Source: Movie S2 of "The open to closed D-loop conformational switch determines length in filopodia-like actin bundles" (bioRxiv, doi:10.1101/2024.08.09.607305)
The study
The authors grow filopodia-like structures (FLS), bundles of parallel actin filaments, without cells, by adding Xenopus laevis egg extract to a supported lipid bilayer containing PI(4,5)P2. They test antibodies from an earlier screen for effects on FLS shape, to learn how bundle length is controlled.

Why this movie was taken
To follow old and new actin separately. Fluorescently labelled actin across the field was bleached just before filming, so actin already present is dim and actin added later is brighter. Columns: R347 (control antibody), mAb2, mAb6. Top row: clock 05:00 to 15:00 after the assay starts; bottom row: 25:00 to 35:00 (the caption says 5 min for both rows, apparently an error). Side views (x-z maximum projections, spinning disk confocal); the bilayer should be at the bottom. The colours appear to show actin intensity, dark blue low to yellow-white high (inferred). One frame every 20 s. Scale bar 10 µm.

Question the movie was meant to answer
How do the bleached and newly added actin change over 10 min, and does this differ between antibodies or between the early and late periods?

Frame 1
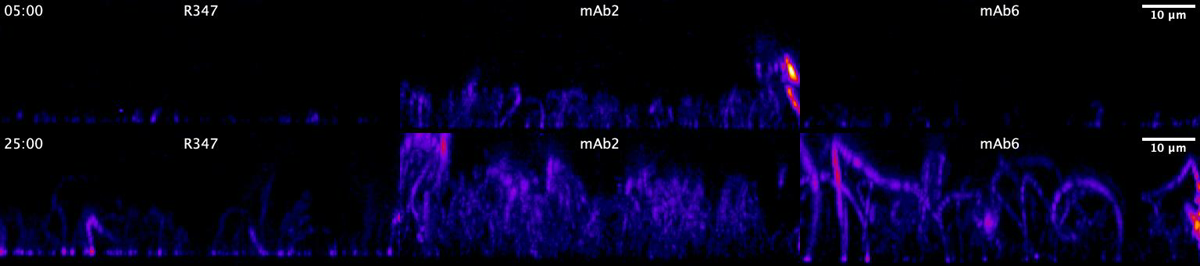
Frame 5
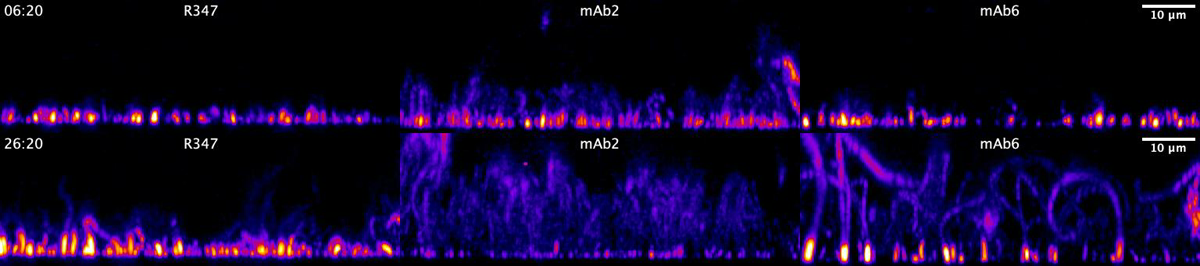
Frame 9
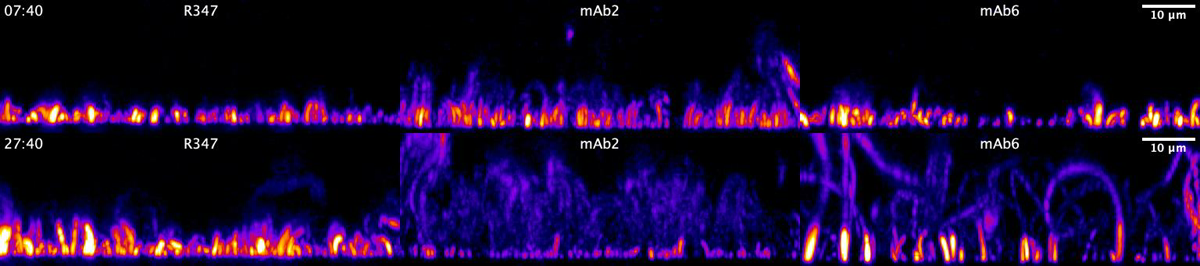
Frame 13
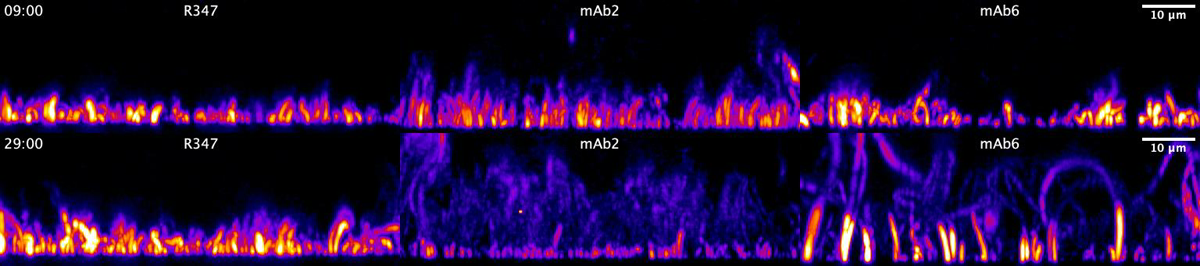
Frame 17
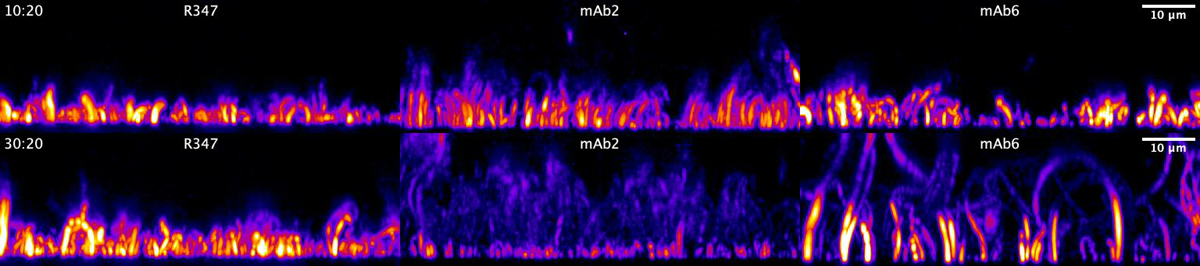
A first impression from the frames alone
Standing bundle height and current assembly are uncoupled, and in mAb2 almost opposed. Seen: at 25 min the tall mAb2 thicket regains little fresh actin, mostly a thin basal band. Short R347 bundles refill quickly, and their fresh layer then stops near 5 µm. mAb6 bundles both incorporate strongly and keep much of their older shaft. Inference: control length is probably limited by how long actin survives. If R347 inserts roughly 1 µm/min and plateaus near 5 µm, actin would last only minutes. mAb2 bundles look like a product of past growth. The two antibodies may therefore reach long bundles by different routes, with changed loss common to both.

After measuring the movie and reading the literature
Tall actin bundles need not be growing fast
In a cell-free test of filopodia-like actin bundles, short control bundles rebuild quickly while a tall mAb2-treated thicket adds little new actin and keeps its old actin; the paper's own legend to this movie says so.

Filopodia-like bundles add actin at the membrane, so after bleaching, bright new actin enters from below and carries older dim actin upwards. Are tall bundles tall because they are being built faster? In this movie tall mAb2 bundles are not. The legend of the movie says so: at steady state incorporation is slower with mAb2, and mAb2 and mAb6 both protect old actin.

What could not be tested comes first. There are no 3D stacks and one late field per antibody, so length, speed and loss per bundle are unknown. Loss of old control actin was tried and was too dim to measure.

The described pattern is there. In 10 min the late control signal rises from 66 to 813 display units, mAb2 from 262 to 482 and mAb6 from 229 to 871. The control front starts at about 0.7 µm/min at half-height, or 1.3 at a lower cut-off, then nearly stops at 5-6 µm. The mAb2 front starts at 0.34 and stops near 2.5 µm; mAb6 starts at 1.35 and reaches about 10 µm. Old actin stays in 3 of 3 late antibody fields, while control shafts are mostly gone by eye within about 3 min. Dividing height by speed gives a control survival of about 5 min, which is an inference.

Three results limit the claim. Only 1 of 3 late antibody fields (mAb2) has a slow front: mAb14 gains less brightness than its control but its front is no slower. Late mAb6 inserts at least as fast as control, so opposition of height and growth is not general. And some old control actin breaks off and drifts.

Why is late mAb2 slow? The authors suggest scarce monomers. I asked whether most bundles had instead stopped, because two streaks grow at about 1 µm/min beneath a canopy that rises only 0.4-0.5 µm in 10 min. Measuring every window alike did not show two groups: 8 of 20 slow, 8 intermediate, 4 fast, against 17 of 20 fast in the young field. General slowing with a fast tail fits as well. Wide velocity variation is known in this system, and local depletion slows recovery in other dense actin networks. Slowness did not follow old-actin density here, which is a weak point against local shortage.

So the finding is real and already reported; the length balance is also known from other networks. The added numbers are a small refinement. Whether mAb2 and mAb6 use different routes cannot be told; Fig 1 gives them similar mean lengths over 20-25 fields.

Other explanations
1. Shortage of free actin (the authors' suggestion for slow incorporation). For: mAb2 speeds are shifted down as a whole, median 0.47 against 1.27 µm/min early, with no gap between slow and fast windows; PMC7148320 shows local depletion slowing recovery in dense networks. Against: two streaks reach about 1 µm/min, and speed does not fall with old-actin density across 20 windows (rho 0.27, p 0.25). Free actin was not measured. About 45% as the main cause of the mAb2 slowness.
2. Most mAb2 bundles have stopped, with a few still active. For: 2 streaks, and 3 of 20 windows pass 5 µm by 6 min. Against: 8 of 20 windows are intermediate, so two groups are not shown. About 20%.
3. New short bundles beneath an old canopy no longer joined to active sites. For: the band reaches 2.5 µm while the canopy rises 0.4-0.5 µm. Against: the 10 min tracking is weak, and the pre-bleach image is filled to the base. The projection cannot show joins. About 30%; overlaps 1 and 2.
4. R347 old actin only leaves the slab. For: 1 dim piece floats free in S1 (26:00-26:40) and 1 arc floats in S2 (27:20-27:40). Against: the figures show other shafts shortening in place. Contributes, but about 10% as the whole answer.
5. Display or projection artefact. Clipping goes the other way; panel contrast is undocumented. About 5%.
6. Two routes to length for mAb2 and mAb6. One field each; cannot tell from field variation.

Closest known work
Nearest: PMC11668490 (opened), the published version: same experiment, same conclusion. Left as new: only numbers for the late front and the two streaks.
PMC7980258 (opened): same bundle system; growth velocities follow one broad symmetric distribution with bundles alternating between growth and shrinkage, and a used reaction mix seeds new bundles. Fast and slow neighbours are therefore expected. No lengthening antibody or bleaching test seen in the passages read.
PMC7148320 (opened): dense formin and Arp2/3 networks on beads; bleach recovery slows at low cofilin, explained by local monomer depletion. Same logic for slow refilling when disassembly is low; purified proteins on beads, no antibodies.
PMC6417862 (opened): branched networks reach a length set by growth against cofilin disassembly, with pieces breaking off. Same principle, different structure.
PMC10152149, PMC10949937 (abstracts only): monomer recycling limits turnover; fascin bundling slows cofilin.

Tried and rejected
Two growth classes in late mAb2: tested with the same measure in all windows and not shown.
Local density as the cause of slowness: no relation in 20 windows, though projection blurs density.
Decay constant for R347 old actin: too dim, and other signal enters the same height.
Vertical tracking in mAb6 and mAb14: smooth shafts bend and slide, and displacements had both signs.
Ten-minute tracking at 4-7 µm in late mAb2: interval -0.9 to 3.8 µm, uninformative.
Window slopes for S1 R347: the front is already high by 1 min, so the slope reads low (4 of 21 at or above 0.7) although 21 of 21 windows pass 5 µm; not used as a speed.
Top-of-column height for the streaks: clipped at the panel edge.
matplotlib colour tables: poor fit.

